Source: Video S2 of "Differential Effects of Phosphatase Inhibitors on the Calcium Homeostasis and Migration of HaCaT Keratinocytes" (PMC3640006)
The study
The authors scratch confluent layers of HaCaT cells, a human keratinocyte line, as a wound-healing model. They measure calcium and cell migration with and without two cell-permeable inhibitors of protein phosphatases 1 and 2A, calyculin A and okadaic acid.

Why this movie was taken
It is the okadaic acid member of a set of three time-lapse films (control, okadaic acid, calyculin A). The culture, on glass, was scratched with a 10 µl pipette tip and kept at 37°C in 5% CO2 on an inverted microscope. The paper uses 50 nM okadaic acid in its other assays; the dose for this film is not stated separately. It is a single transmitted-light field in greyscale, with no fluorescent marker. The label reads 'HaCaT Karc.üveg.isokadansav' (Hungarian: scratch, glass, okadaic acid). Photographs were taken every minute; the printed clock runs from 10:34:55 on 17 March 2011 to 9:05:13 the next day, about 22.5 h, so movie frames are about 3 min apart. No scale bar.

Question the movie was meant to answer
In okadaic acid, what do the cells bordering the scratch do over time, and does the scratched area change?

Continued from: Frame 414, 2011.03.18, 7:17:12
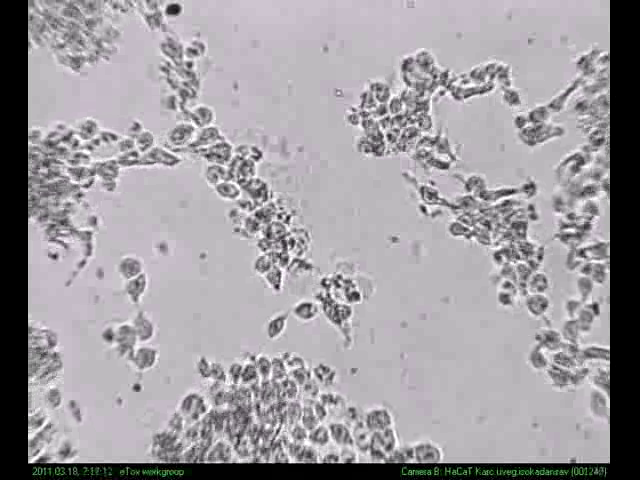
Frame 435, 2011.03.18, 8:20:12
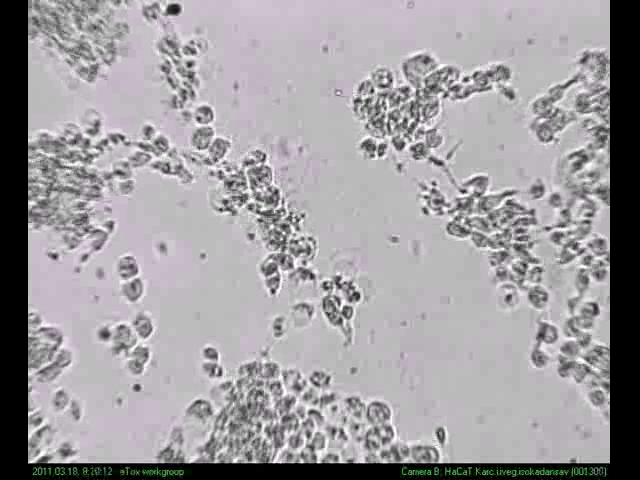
The keratinocytes are now letting go of more of their remaining extensions, and the long-lived tension-bearing cells are failing late and abruptly. The tapered cell at the near sheet's broken bridge keeps its shape until about 8:08, then becomes knobbly by 8:20. Smooth cells in the cord's upper part turn granular in the same interval and leave a few round cells behind. This resembles blebbing death, perhaps triggered as adhesion is lost, though no marker proves it.

Smaller anchors yield earlier. The forked strand's tip, fixed until now, draws back by about 7:50, and a cell in the opening loses its tail. The two wound-side spindles round up and become pale, possibly through swelling or detachment. The lower mound's edge contracts, stranding a round pair.

The opposite rosette still holds a taut strand to the cells below, so some junctions resist, while a round group farther down splits. No cell clearly respreads, and the scratch stays open.

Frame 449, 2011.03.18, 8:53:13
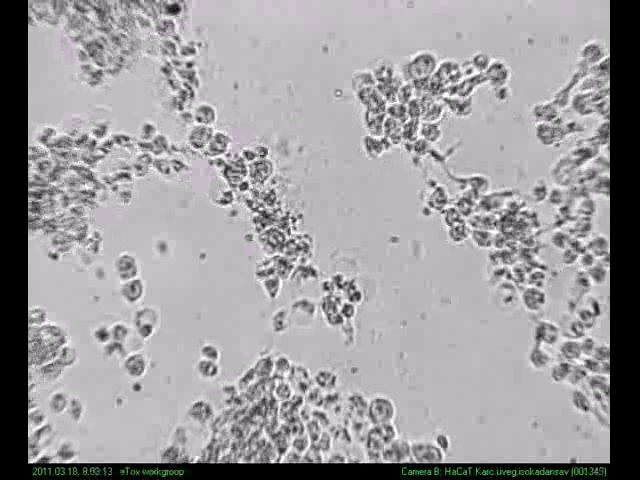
The keratinocytes are still drawing in and breaking up locally, but the network now changes slowly, probably because few anchored, tension-bearing cells remain. In the near sheet, what is left of the forked strand's base shortens steadily onto the dense patch and ends as granular bodies. The tapered cell at the broken bridge also shrinks back, leaving only small pieces facing the cord.

In the small group inside the large opening, one round cell gives way to smaller bodies while its neighbour turns pale with a dark, off-centre mass. This fits fragmentation and swelling or condensation in dying cells, though no marker proves it.

The opposite rosette pulls its outlying cells inward, and its border becomes more rounded. Its strand to the cells below persists but now curves, so it probably carries less tension, and another drawn-out bridge remains farther back. No front advances, and the scratch stays open.

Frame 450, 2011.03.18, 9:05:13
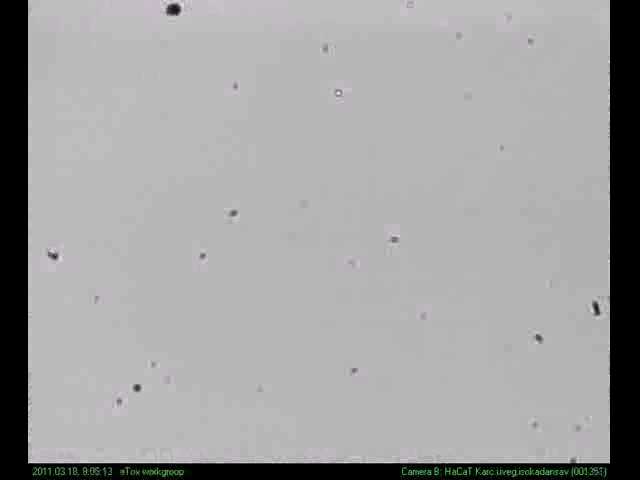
This frame says nothing about the keratinocytes' final state, because the culture has almost certainly been removed from view. In the previous frame both sheets still held large, joined clumps, yet here every cell, strand and fragment is gone. Detachment under okadaic acid could free clumps, but would hardly clear both sides so completely in one frame step, about three minutes by the photograph counter. The remaining specks match ones seen before at the same positions, so they are dirt in the optics, not surviving cells. The residues that served as landmarks on the glass have gone too, which confirms that they lay on the dish and were sound references for the early migration.

The biological record therefore ends with the previous frame: border cells first migrated collectively and narrowed the scratch, then rounded, contracted into cords and clumps, and many probably died, leaving it open. In the untreated control film of this set the sheet fills the field in about 15 hours and shows no such collapse. Okadaic acid is therefore the likely cause, although the two films come from different cultures and show one field each.

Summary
HaCaT keratinocytes close a scratch by collective crawling: border cells spread onto the glass while junctions carry traction to the cells behind. Here the system works first and then fails. From about 10:35 to 19:00 both sheets stayed joined and narrowed the gap, the opposite sheet gaining most as a blunt lobe, and several cells divided normally. From shortly after 19:00 rounding spread, and by 21:50 forty or more cells were round, although the lobe had advanced until then. By 0:02 flat cells were contracting, openings were merging and migration had stalled.

From about 22:40 more and more cells turned knobbly or fragmented, probably blebbing death, though there is no death marker. By 4:02 the near front was a cord with bare glass behind it. Between 5:15 and 7:17 links thinned, broke and recoiled, leaving separate clumps. This fits actomyosin tension outlasting adhesion to glass, with phosphatase inhibition the likely cause. Change had slowed by 8:53. The empty 9:05 frame probably shows the culture removed.

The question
The movie gives a clear description: border cells first migrate as joined sheets, then round, contract into cords and clumps, and many probably die. The gap narrows substantially between 10:34 and 21:50, to roughly a third of its starting width or less at the opposite lobe and to about half near the top, then hardly changes and never closes. By 4:02 and 6:29 the distance between fronts no longer measures healing, because glass behind them has emptied and total cell-free area has grown. The 9:05 frame should be excluded.

The companion films help with the cause. The untreated sheet fills the field after about 15 hours of filming, in line with its caption (closed by the 17th hour), with only scattered round cells. In calyculin A the gap also stays open, but the sheets remain spread and do not collapse into cords. Failure to close and the collapse are therefore unlike control behaviour and probably due to okadaic acid. Each condition is one field from a separate recording, and the dose and time of addition are not stated for this film, so the strength of the effect remains unmeasured.

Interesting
1. Widespread rounding begins only about eight and a half hours into filming, after productive migration. Inhibition may build slowly, or phosphorylation may have to pass a threshold. The delay is clear; its cause is unknown. Test with dose series, washout and timed phospho-myosin and phospho-keratin blots, alongside vehicle controls.

2. Rounding and probable death are separate steps. Some cells, including the smooth pair, stay round for hours, while others turn knobbly within about ten minutes. In neuroblastoma cells given a much higher dose of okadaic acid, commitment to death also came after rounding, as shown by removing the toxin (PMC3721204). I am fairly confident of the separation, less so of apoptosis. Test with live caspase-3 and annexin V reporters, with and without caspase inhibitor. Mitotic arrest may also occur: one early cell divided about 25 minutes after its plate appeared, but another held a rotating bar for about two hours and then stayed round past midnight without daughters. A DNA label would test this.

3. Many cells stay linked after losing their spread on glass, and broken strands recoil. Junctions may outlast integrin adhesions under actomyosin tension. The recoil is visible; the mechanism is probable. Test with labelled E-cadherin and paxillin, laser cutting, and blebbistatin or ROCK inhibition.

